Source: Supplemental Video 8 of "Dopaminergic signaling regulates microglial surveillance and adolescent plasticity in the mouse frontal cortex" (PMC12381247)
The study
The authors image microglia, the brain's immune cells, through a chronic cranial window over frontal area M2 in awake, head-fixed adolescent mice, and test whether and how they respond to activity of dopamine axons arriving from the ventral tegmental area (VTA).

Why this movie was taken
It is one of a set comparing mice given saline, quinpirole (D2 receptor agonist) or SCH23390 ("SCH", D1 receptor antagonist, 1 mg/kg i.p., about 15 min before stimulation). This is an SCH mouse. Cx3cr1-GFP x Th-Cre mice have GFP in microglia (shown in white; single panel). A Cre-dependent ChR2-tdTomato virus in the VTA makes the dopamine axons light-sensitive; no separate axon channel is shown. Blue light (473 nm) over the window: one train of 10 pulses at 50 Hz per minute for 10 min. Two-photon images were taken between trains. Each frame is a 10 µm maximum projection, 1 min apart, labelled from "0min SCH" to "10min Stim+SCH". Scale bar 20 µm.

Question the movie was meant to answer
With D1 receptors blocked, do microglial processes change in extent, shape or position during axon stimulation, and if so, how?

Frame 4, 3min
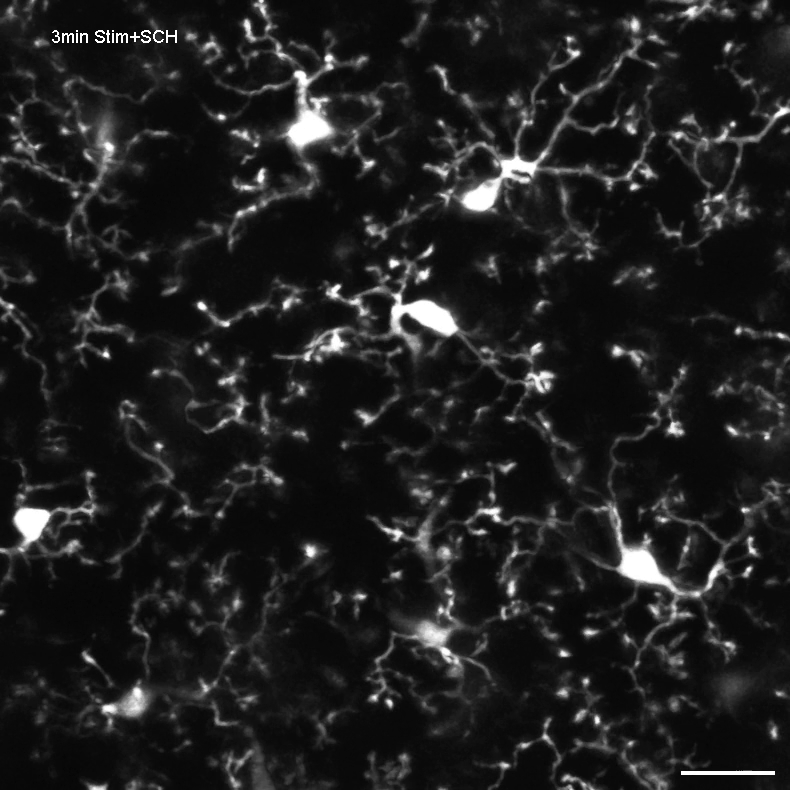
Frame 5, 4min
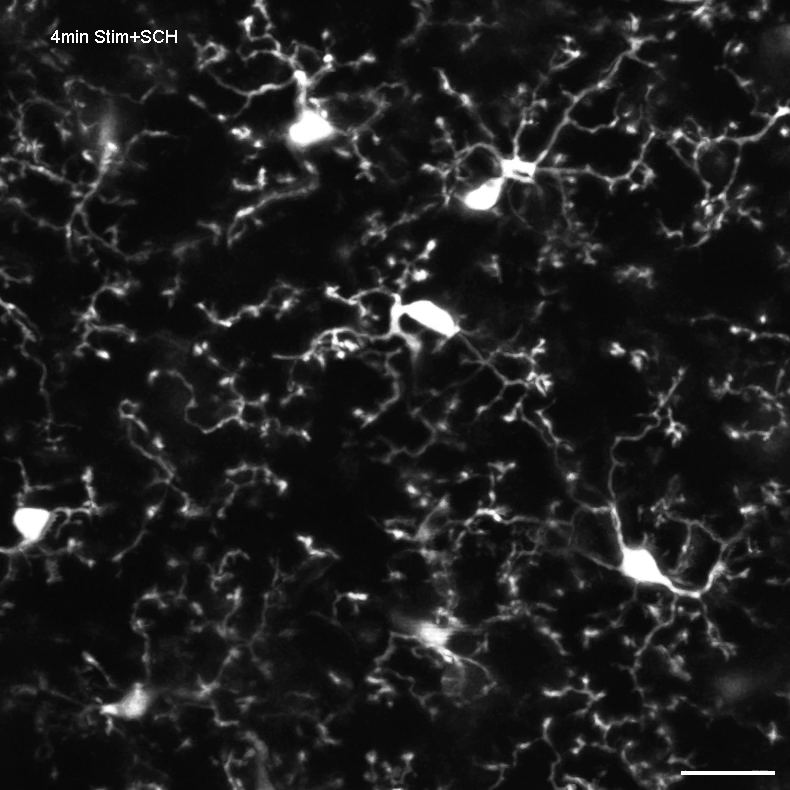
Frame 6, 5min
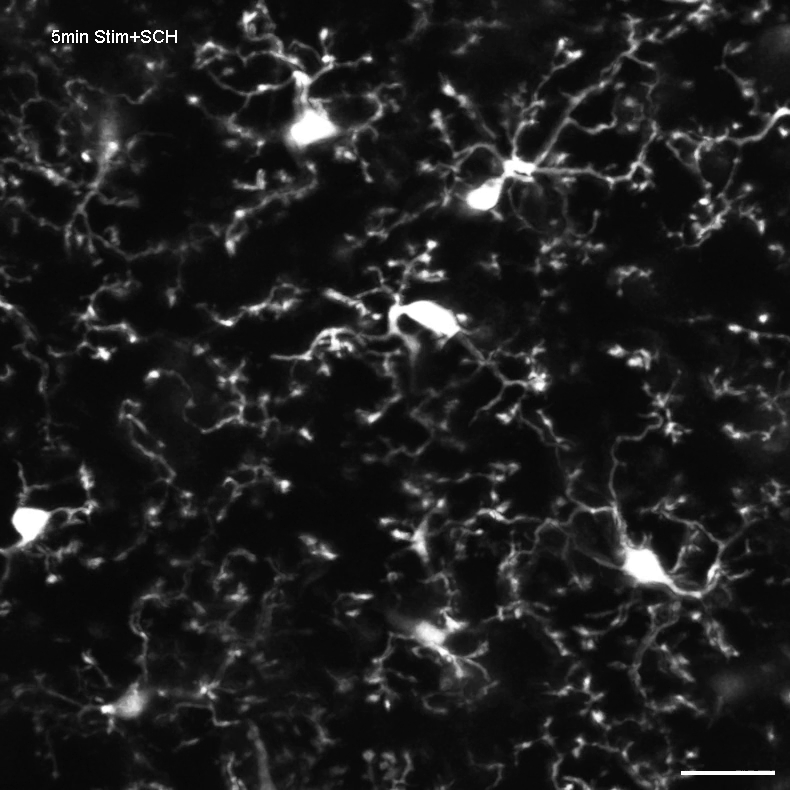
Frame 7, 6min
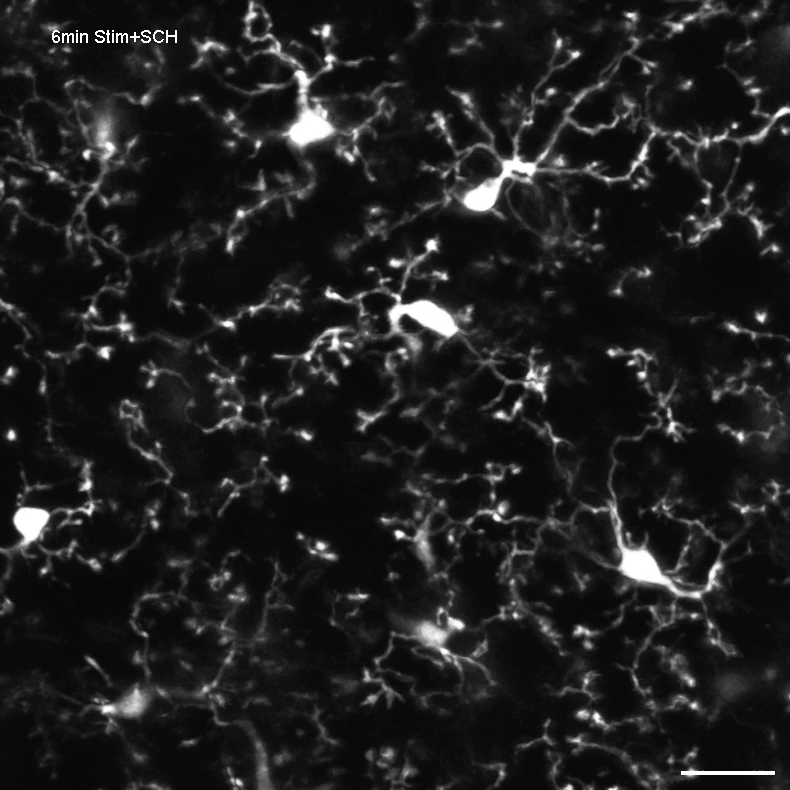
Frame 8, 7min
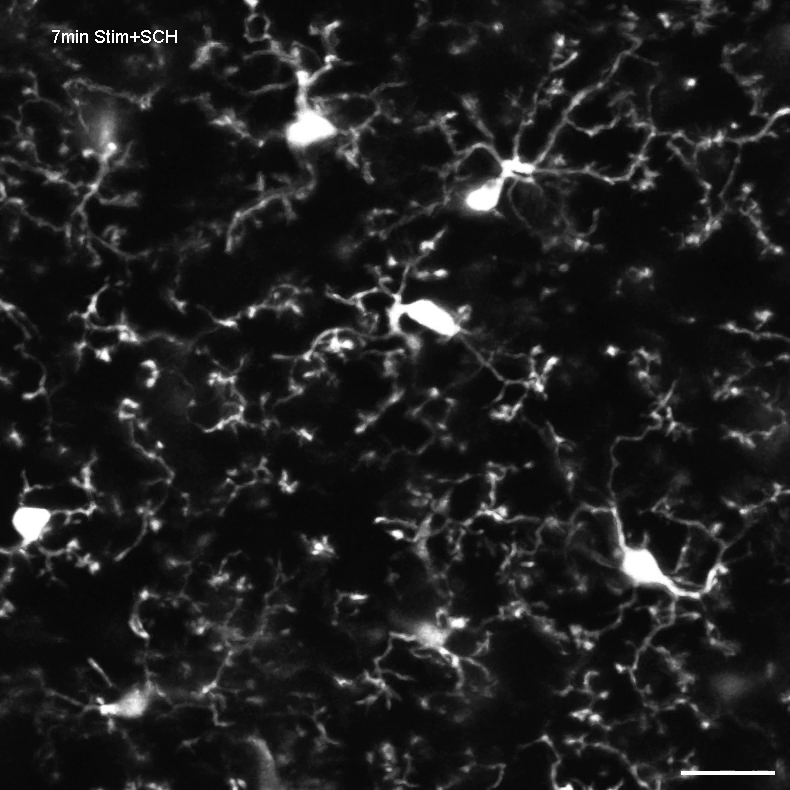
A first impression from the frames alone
One whole branch withdraws at a steady rate under D1 blockade while its neighbour keeps the length it gained. Seen: the branch falls from about 25 µm to a stub of about 3 µm, mostly from 3 to 10 min at roughly 3 µm per minute. A swollen end moves toward the base, and the adjacent side branch gains about 6 µm early and keeps it. Established: fine twigs turn over on actin, while thick branches hold microtubules. Inference: sustained one-way loss for seven minutes looks like a committed retraction programme rather than random survey. It shows that the retraction machinery works with SCH23390 present. The opposite fates of neighbouring branches point to a branch-level switch, perhaps with shared material. The branch could instead be tilting out of the slab.

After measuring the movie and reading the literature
One microglial branch retracts almost fully despite D1 blocker
In one mouse given a dopamine D1 blocker, one microglial branch more than 20 micrometres long shrank back almost completely within about seven minutes while a neighbouring twig grew and stayed, which looks like the branch turnover microglia are already known to show.

What could not be tested comes first. The raw z-stack is not available, so tilt is not excluded; nothing labels microtubules; and two attempts to count long losses across five movies missed the very branch in question, so there is no base rate for any condition. Everything below rests on 1 branch in 1 cell of 1 mouse.

What is seen is real. In the upper-right cell, a branch reaching toward the upper cell shortens from about 23.5 to about 4 µm, nearly all between 3 and 10 min. The mean rate is 3.0 µm/min and hardly depends on threshold. It is not quite steady: the front speeds up to about 4.4 µm/min near 8 min, then slows. A bright swollen end travels inward with it. The twig from the nearby arch extends about 6 µm by 5 min and reaches about 10 µm at 10 min, although at stricter thresholds its dim base breaks the trace at 7-8 min. Frames are registered within a third of a pixel and brightness has been equalised.

Tilt is the serious rival. The tip brightens rather than dims, and corridor GFP stays constant over the first 4 µm of shortening, as if material gathers in the bulb. Against my reading, a nearby landmark dims by a quarter, so a small focus change is possible. I put true retraction at about 85%.

The larger claims are weaker. A committed programme or branch switch cannot be read from eleven frames of one branch. Shared material is not supported: the neighbour gained its GFP before most of the branch's was lost. That a branch can retract with SCH23390 on board is fair for this branch only. Fig. 4g shows unchanged average volume with SCH, which allows retractions balanced by extensions, so there is no contradiction with the paper.

One of four other 10-min movies, quinpirole, has a comparable but abrupt loss. None was recognised in the enlarged parts of the other three, which is not a valid negative.

Thick microglial branches in zebrafish retract at 3.61 ± 0.82 µm/min, and primary processes disappear during normal turnover in awake mouse cortex. The source paper outlines single retracted processes without drug but, in what I read, does not discuss this one. Fig. 5, on boutons, was not opened.

Conclusion: a clear example of what is most likely ordinary branch retraction, under a new drug condition. Cause and mechanism are untested, and interest is low to modest.

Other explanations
1. Branch tilts or leaves the 10 µm slab (about 15%). For: signal falls after 6 min and is not all recovered in plane; a neighbouring landmark dims by a quarter. Against: the tip brightens, stays compact and moves along the path, and corridor GFP is conserved over the first 4 µm of shortening. Proximal brightness (95-151) is weak evidence because it is sampled 1-4 µm from the arch; the hub is saturated and uninformative.
2. Retraction caused by dopamine-axon stimulation through another receptor or residual D1 (about 10%, untested). For: it happens during stimulation; the paper suggests other receptors or secondary signals in adults. Against: starts only after about 3 min, the neighbour extends, and group volume does not fall with SCH (Fig. 4g).
3. Committed programme or branch-level switch: cannot be told from ordinary branch retraction with 1 branch and 11 frames.
4. Shared material with the neighbour: not supported. Over 0-6 min the neighbour gains 1026 units while the branch loses 184; over 6-10 min the branch loses 2168 and the neighbour gains 108, the arch 767 (the arch area may include the stub).
5. Drift, bleaching or splice artefact (under 2%).

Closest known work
Nearest: PMC9674339 (passages opened): zebrafish microglia have thin actin filopodia (retract 8.11 ± 0.81 µm/min) and thicker branches with actin and microtubules (retract 3.61 ± 0.82 µm/min). Same: speed class and retraction of larger branches. Differs: larval zebrafish, labelled cytoskeleton, no dopamine drug.
PMC6513965 (passages opened): mouse cortex, awake two-photon; primary processes disappear or shorten over 30 min; damage-directed velocity 1.6-2.5 µm/min awake. Same: whole-process loss as normal turnover. Differs: no D1 drug or optogenetics, no one-minute trace of one branch.
PMC5783715 (abstract only): constant extension and retraction of processes, THIK-1.
PMC10746140 (abstract only): brain-state-dependent surveillance.
PMC12381247 (source, opened): averaged retraction to stimulation, absent with SCH. A search for D1/SCH23390 and microglial retraction found nothing closer.
Left as new: one minute-by-minute trace of a near-complete branch retraction with SCH on board.

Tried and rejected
Contiguous-trace length failed where shaft brightness dips; the outer front was used instead. Two automatic long-loss detectors on five movies missed the known SCH branch as one long event, so their counts are not used. For completeness, a check gave lost/gained skeleton fractions of 0.196/0.183 SCH, 0.136/0.030 unstimulated, 0.217/0.202 stim, 0.182/0.179 Sal, 0.184/0.144 Quin, and losses over 10 µm of 4, 1, 3, 1, 4: unvalidated, and they show no SCH-specific pattern. First Quin kymograph used a wrong scale; its micrometre values are discarded and a check assumes the main-movie scale. Matching the SCH cell to Video 11 peaked at 0.28, a different field. Shared-material idea tested and not supported.

